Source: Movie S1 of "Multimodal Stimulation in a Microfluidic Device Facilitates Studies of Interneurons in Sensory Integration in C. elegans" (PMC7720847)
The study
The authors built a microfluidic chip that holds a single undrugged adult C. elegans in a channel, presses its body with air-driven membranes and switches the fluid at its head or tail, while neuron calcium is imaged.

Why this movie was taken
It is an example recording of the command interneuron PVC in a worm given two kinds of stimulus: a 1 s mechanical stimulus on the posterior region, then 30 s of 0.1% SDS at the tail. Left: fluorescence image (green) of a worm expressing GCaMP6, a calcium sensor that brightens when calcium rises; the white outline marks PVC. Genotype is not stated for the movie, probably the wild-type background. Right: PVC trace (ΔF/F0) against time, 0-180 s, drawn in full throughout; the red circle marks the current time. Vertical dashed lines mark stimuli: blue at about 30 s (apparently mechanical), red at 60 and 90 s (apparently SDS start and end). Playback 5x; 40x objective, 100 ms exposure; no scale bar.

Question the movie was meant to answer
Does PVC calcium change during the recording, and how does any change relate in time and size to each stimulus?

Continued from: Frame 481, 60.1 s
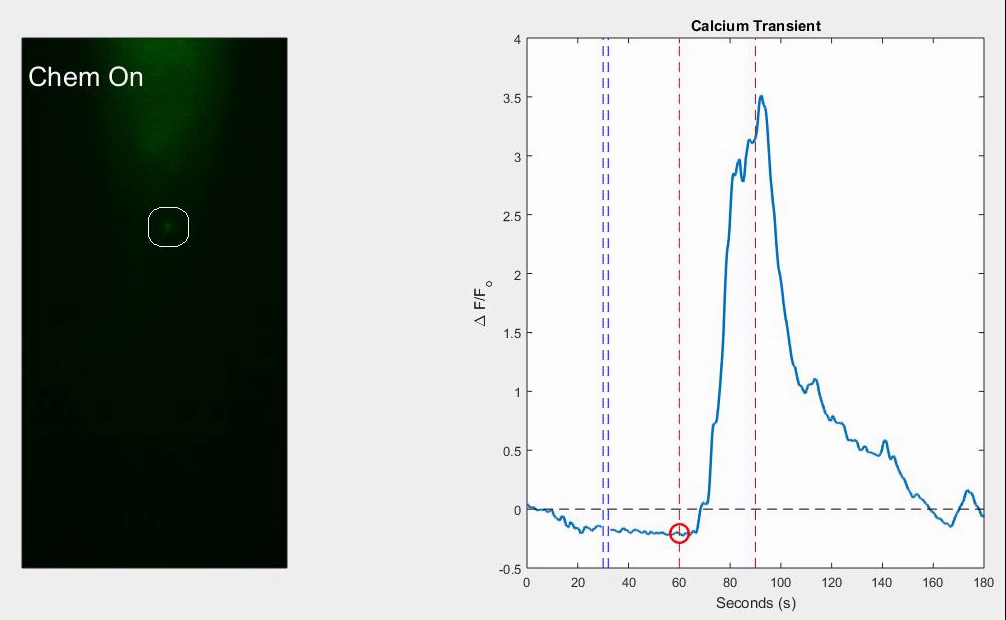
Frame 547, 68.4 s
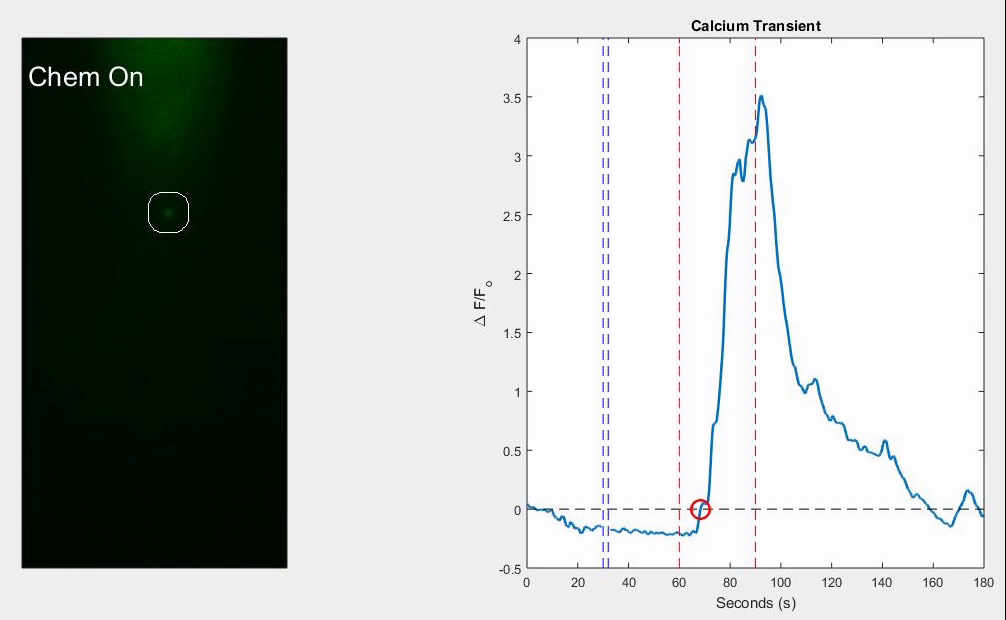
PVC begins to be excited about 7 s into the SDS step. Its ΔF/F0 stays near -0.21 until about 64 s, edges up to about -0.19, then climbs to 0 between 67.0 and 68.4 s as the cell body brightens slightly. Zero here is not rest: relative to the pre-SDS level, fluorescence is up by roughly a quarter. The rise is faster than the earlier drift, fitting calcium entry as PVC depolarises, probably through PHB and perhaps PHA input, though neither is imaged.

The tail also moves headward, slightly between 64.3 and 65.6 s, then further as the signal climbs. Earlier headward pulls brought no comparable rise, so motion alone is a poor explanation, although a focus change could contribute. The direction fits PVC promoting an escape forward, but the first small shift precedes the main calcium rise, so a parallel pathway or another spontaneous pull is equally possible.

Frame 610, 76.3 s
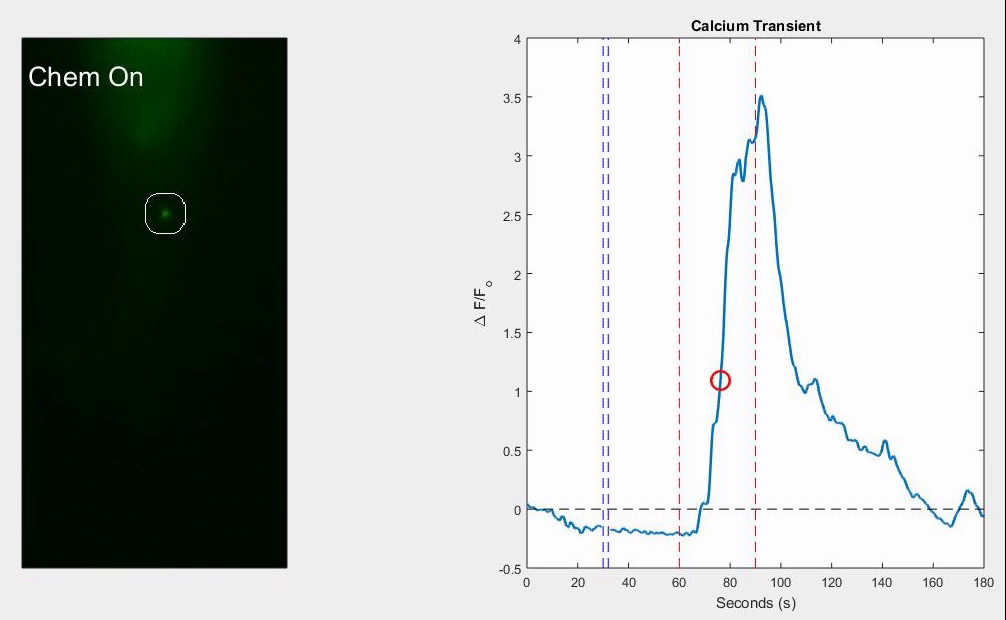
PVC is now strongly excited while SDS is still being delivered, and its calcium climbs in steps. ΔF/F0 pauses near 0.05 from 69.6 to 71.0 s, rises to about 0.73 by 73.7 s, pauses again, then reaches about 1.1 as the cell body becomes a distinct bright spot. Fluorescence is now roughly 2.7 times its pre-SDS level. The steps could reflect bursts of phasmid input, SDS reaching the cilia unevenly, or voltage-gated calcium channels in PVC opening as it depolarises. GCaMP6 responds nonlinearly, so fluorescence may exaggerate how abruptly calcium rises.

The tail slips slightly tailward until about 71 s, then creeps headward, all within about one cell width; the gut swings sideways late. Since calcium rises with so little displacement, motion becomes a still weaker explanation. The earlier headward pull has not grown into a sustained escape, so PVC's excitation has no clear motor consequence here, perhaps because the channel restrains the worm.

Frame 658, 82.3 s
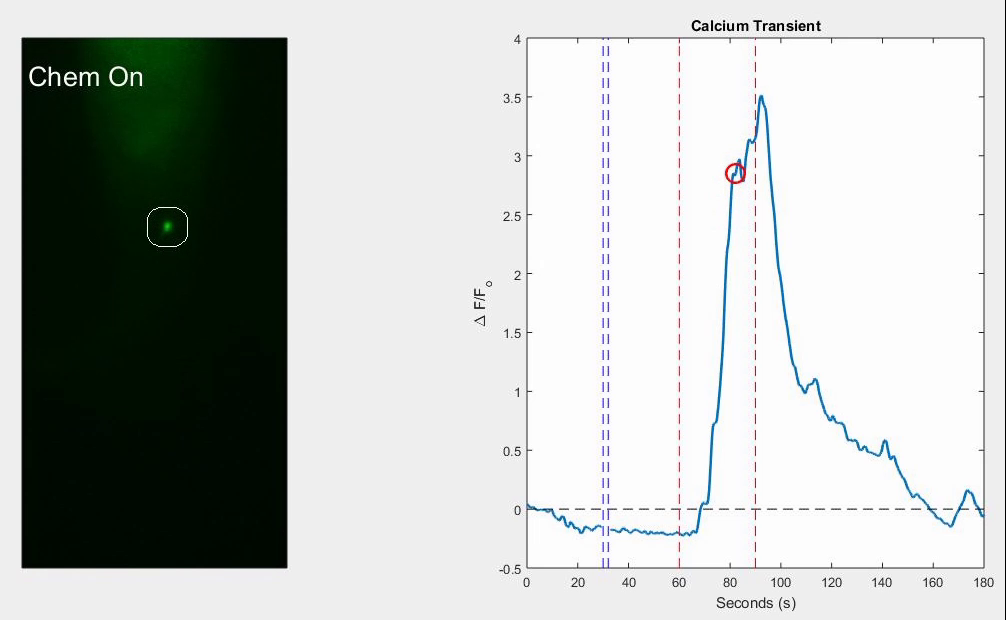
PVC's excitation keeps building under SDS, then levels off for the moment. ΔF/F0 climbs almost steadily from about 1.1 to 2.6 by 80.3 s, then slows and settles near 2.85, while the cell body brightens further. Fluorescence is now nearly five times its pre-SDS level. This smooth stretch, unlike the earlier steps, suggests sustained depolarisation with calcium entry outpacing removal, probably driven by continuing phasmid input. As the rise flattens, pumps and buffers may be catching up with entry, or the input or calcium channels may be adapting. Full GCaMP6 saturation is unlikely, because the drawn trace goes on to about 3.5.

Meanwhile the posterior bends or rolls further: the gut swings sideways relative to PVC until about 78 s, only partly returns, and stays offset. PVC itself moves tailward by about one and a half times its own width. A swing of similar size before any stimulus came without a calcium rise, so the posture change does not explain the signal, nor can it be credited to PVC. The signal has now risen during both headward and tailward movement, so position along the channel cannot explain it either. No forward escape is visible, although the channel may prevent one and the rest of the body is unseen.

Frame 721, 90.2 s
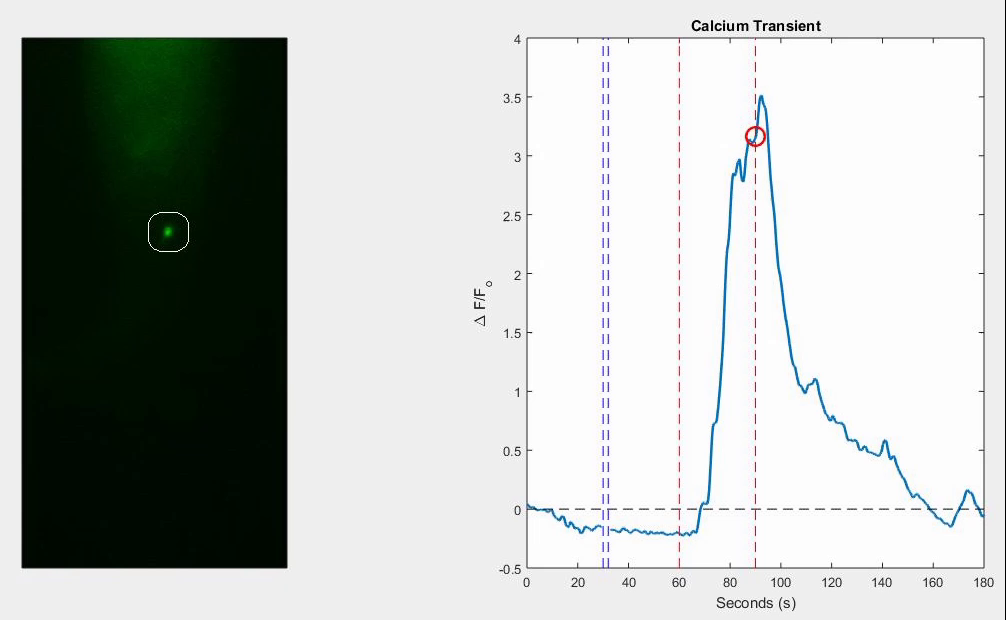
PVC stays strongly excited through the last 8 s of SDS, with calcium now close to a plateau. ΔF/F0 reaches about 2.97, dips to 2.80 at 84.9 s, then rises to about 3.13 by 87.6 s and holds near 3.17, over five times the pre-SDS fluorescence. Calcium entry and removal are probably almost balanced, with no sign yet that adaptation has ended the response.

PVC moves headward by less than its own width until 84.9 s, then tailward by more than its width by 87.6 s and stays there. The dip and recovery track this shift, so a focus change may explain that wobble, though not the large response.

"Chem On" has just gone off, too recently to judge recovery. The drawn trace peaks about 2-3 s later, fitting residual detergent before washout, although an off-response or a flow disturbance is possible. If SDS clears about as slowly as it arrives, delivery may explain only part of the 7 s onset delay, unless adaptation hastens the decline.

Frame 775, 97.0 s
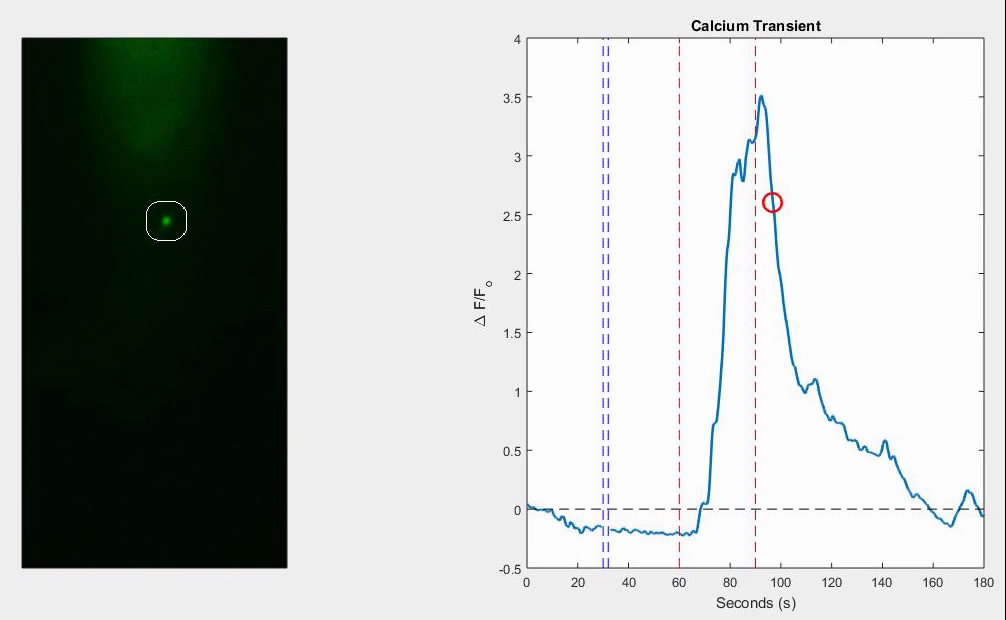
PVC's excitation passes its peak and begins to subside after SDS is switched off. ΔF/F0 rises from about 3.17 to 3.51 by 92.4 s, eases to 3.43 by 93.6 s, then falls faster to 2.60. About a quarter of the rise above the pre-SDS level is lost, and the cell body remains distinct. Calcium entry has probably dropped below removal by pumps and exchangers as phasmid drive fades, with slow GCaMP6 calcium release perhaps smoothing the fall.

The late rise is steeper than the plateau before it, so residual detergent alone, which I suggested earlier, explains it less well. An off-response, as some other nociceptors show, or a flow disturbance could contribute. The decline begins within about 3 s, so if washout resembles delivery, part of the 7 s onset delay probably lies in the circuit.

PVC creeps headward by about its own width, mostly after the peak. A focus change could deepen the fall slightly, and this small shift does not show an escape.

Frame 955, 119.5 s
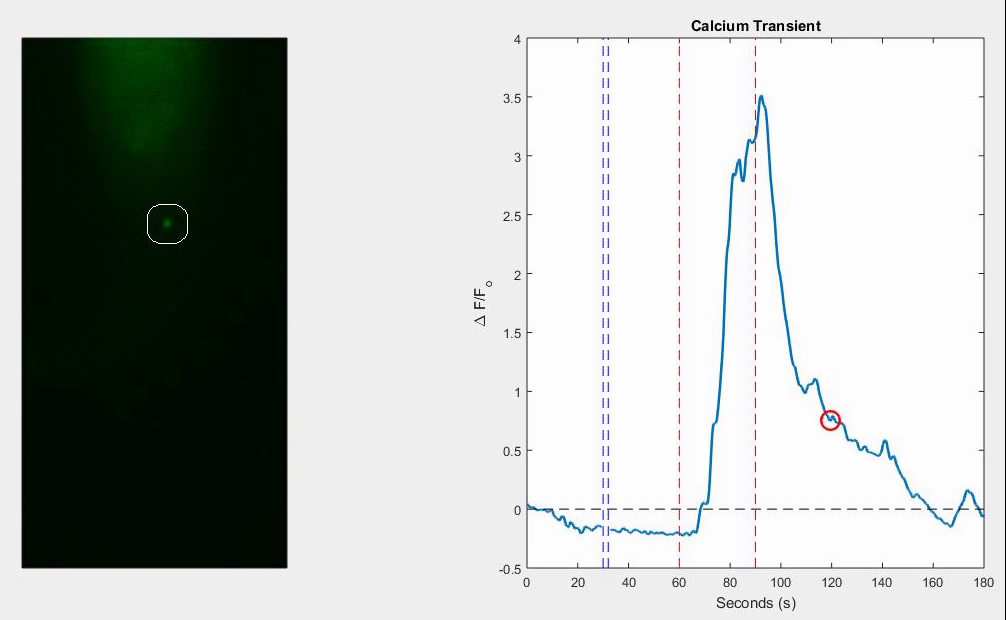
PVC is recovering from the SDS response in two phases, first fast and then slow. ΔF/F0 falls from 2.60 to 1.28 by 104.5 s, roughly halving the rise above the pre-SDS level in 7-8 s. It then slows, bottoms near 1.0 around 110 s, rebounds to 1.1 near 113.5 s and reaches 0.75. About a quarter of the peak rise remains, and the cell body has faded to a dim spot.

Even the fast phase is probably paced by fading phasmid drive more than by calcium removal. In the authors' companion recording, PVC's signal after a brief press first halves in about 3 s, so pumps, exchangers and GCaMP6 unbinding can act faster than they appear to here, at least in that worm. The slower tail could reflect residual SDS, lingering circuit activity or mitochondria releasing stored calcium.

PVC shifts headward by about half its width near 109.5 s, at the low point, and returns by about 112 s as the signal rebounds. A focus change could therefore produce the rebound, although brief renewed input is also possible. Overall the cell ends less than its own width tailward, so displacement cannot account for most of the fall. No escape accompanies the recovery.

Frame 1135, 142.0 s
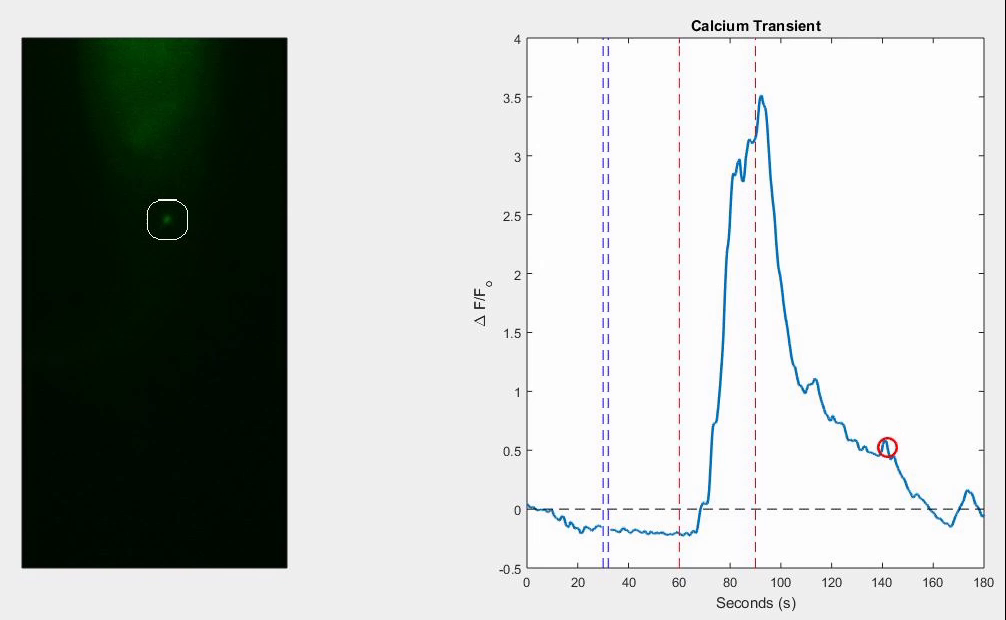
PVC stays mildly excited 50 s after SDS ended, and its recovery has almost stalled. ΔF/F0 steps from 0.75 to about 0.52 by 130.8 s, creeps to 0.46 by 138.3 s, then bumps to nearly 0.6 around 141 s and is already falling at 142.0 s. Fluorescence remains almost twice its pre-SDS level.

Passive clearance alone should slow smoothly, yet the drawn trace falls faster again after about 144 s. That favours weak continuing input, from lingering circuit activity or traces of SDS, over the mitochondrial release I suggested earlier. The bump may be a brief burst of such input. The trace later approaches its pre-SDS level, so lasting detergent damage to PVC is unlikely.

PVC nods headward by over half its width between about 124 and 126 s, returns by about 128.5 s, then settles slightly headward and stays nearly still. The signal drops during the nod but does not recover on the return, so a focus change cannot explain the whole step. The bump comes with a displacement of only about a quarter of the cell's width. The tail shows no escape.

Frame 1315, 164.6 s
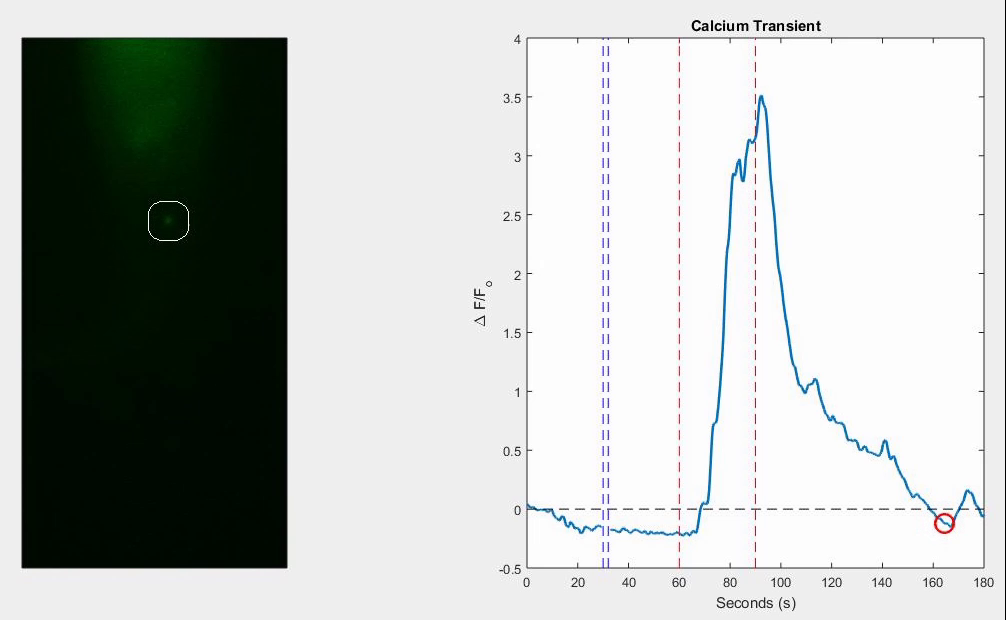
PVC has now come close to its pre-SDS level, and the stalled excitation has given way to a renewed decline. ΔF/F0 falls from 0.52 to about 0.12 by 153.3 s, pauses briefly, then slides through zero to about -0.12. Fluorescence is only about a tenth above its pre-SDS level, with 2-3% of the peak rise left, and the cell body is again a faint spot.

The remaining excess halves roughly every 5-10 s, close to the 7-8 s of the first fast phase. This supports weak continuing input having held calcium up during the stall. Because PVC in the companion recording can first halve its signal in about 3 s, that input probably dwindled gradually while pumps and exchangers kept pace, rather than stopping at once. Bleaching may have lowered the true baseline, so slightly more calcium could remain than the trace suggests.

PVC nods headward and tailward several times, by up to about its own width, the largest slip tailward coming at about 151 s. The signal falls through movements in both directions, so displacement explains little, and the tail shows no escape.

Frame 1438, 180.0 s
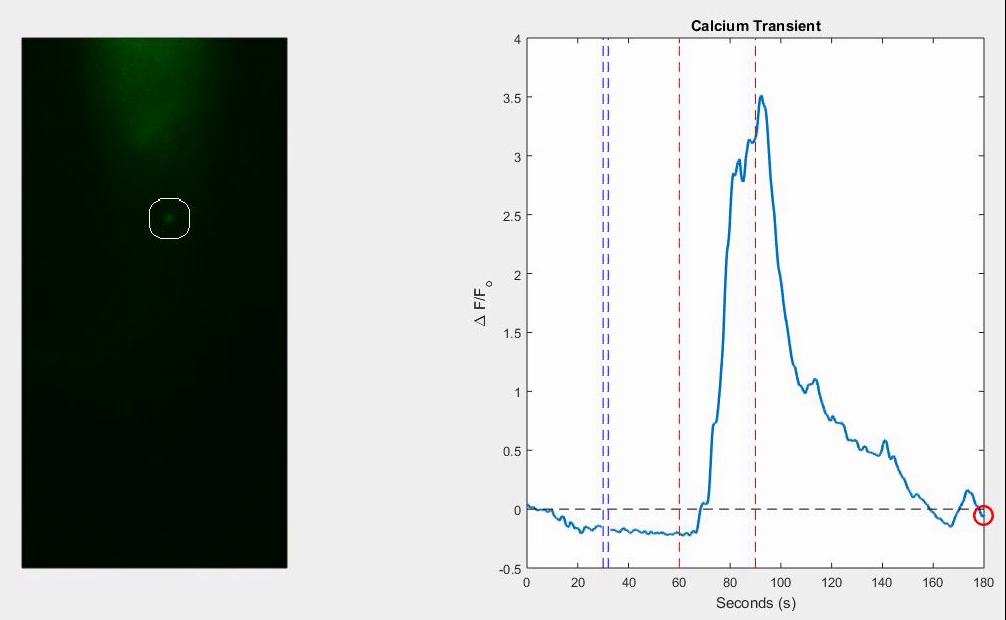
PVC briefly becomes active again, some 77-84 s after SDS ended. ΔF/F0 bottoms near -0.15 at 167 s, rises to about 0.16 by 174 s and falls to -0.05 at the end, and the cell body visibly brightens and fades with it. The rise is about 8% of the peak response, but larger than the pre-SDS wobble. Clearance alone cannot raise calcium, so weak renewed input, from lingering circuit activity or spontaneous signalling, is probable. PVC slips tailward by less than its own width as the signal rises and eases headward as it falls, so a focus change could contribute; a similar tailward slip at about 151 s brought no rise, which makes focus a weaker explanation.

The recording ends with fluorescence about a fifth above its pre-SDS level. In this worm, the press gave no clear PVC response, whereas SDS gave a large, delayed and long-lasting one. That supports strong chemical drive here, but one trial in fixed order cannot show whether the press altered the SDS response.

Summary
PVC is a tail command interneuron that, from other work, pools posterior touch and phasmid chemical input and promotes forward crawling. At rest (0-30 s) its GCaMP6 signal drifts from 0.05 to about -0.15 without any clear excitation, although the undrugged worm repeatedly pulls, slides and bends or rolls its tail. The press at about 30-32 s gives no clear response, and PVC stays quiet until SDS is switched on at 60 s, despite another tail pull just after the press. Calcium begins a clear climb near 67 s, pauses and steps upward to about 1.1 by 76 s, reaches a near-plateau around 3 by 82-90 s, and peaks at 3.51 at 92.4 s, just after switch-off. Fluorescence is then nearly six times its pre-SDS level. Probably, phasmid input depolarises PVC and calcium enters, then falls as that input fades and pumps and exchangers clear it. Recovery is fast to about 105 s, nearly stalls until about 144 s, resumes, and is interrupted by a small rise at 167-174 s. The recording ends at -0.05, slightly above the pre-SDS level.

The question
PVC calcium clearly changes, and the large change belongs to the SDS period. The 59.7 s frame shows a faint cell body at about -0.21. By 90.2 s the cell body is a distinct bright spot at about 3.17. At 180.0 s it is dim again. The rise lags SDS onset by about 7 s, peaks about 2 s after its end and outlasts it by over a minute. The press gives no clear change in the frames at 30.1, 32.3 and 54.9 s. The trace has a gap there, but the cell body stays visible and brightens by only about a tenth, probably through focus, so a strong brief transient did not occur. In the authors' companion recording the reverse happens: 5 s of SDS gives no clear PVC response, and the 1 s press that follows makes the cell body about ten times brighter within 2 s. PVC can therefore answer touch, and the silence here belongs to this trial. The movie answers clearly for SDS timing and size, and for touch only in this worm. One trial in fixed order cannot show whether the two stimuli interact.

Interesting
1. PVC starts its main rise about 7 s after the SDS switch but begins falling within 3-4 s of its end. In other work, worms stop backing into SDS in about 0.7 s [PMC3130637], so phasmid signalling itself can be fast. The 5 s pulse in the companion recording, shorter than this lag, drew no clear response, which hints that PVC needs SDS to build up or input to accumulate. I am moderately unsure, because flow at the tail was not measured and the recordings differ. Adding a dye to the SDS and imaging PHA, PHB and PVC together for several pulse lengths would separate these.

2. PVC's recovery is slow and uneven: its excess first halves in 7-8 s, nearly stalls, then speeds up after 144 s, and the signal rises again at 167-174 s. After the companion's press, the excess first halves in about 3 s, so lingering input probably sets the pace here. I am fairly confident about the stall but less so about the late rise, because focus may contribute. A calcium-insensitive red reference, buffer-only controls and silencing PHB would test it.

3. PVC's calcium does not follow tail movement: pulls and sideways swings occur while it is quiet, and strong excitation brings no visible sustained escape. The channel may block crawling, or PVC may need partners such as AVB, whose removal shortens forward runs far more than removal of PVC does [PMC3788333]. I am unsure, since only the tail is seen. Whole-body imaging in a looser channel, with AVB imaged alongside, would test this.

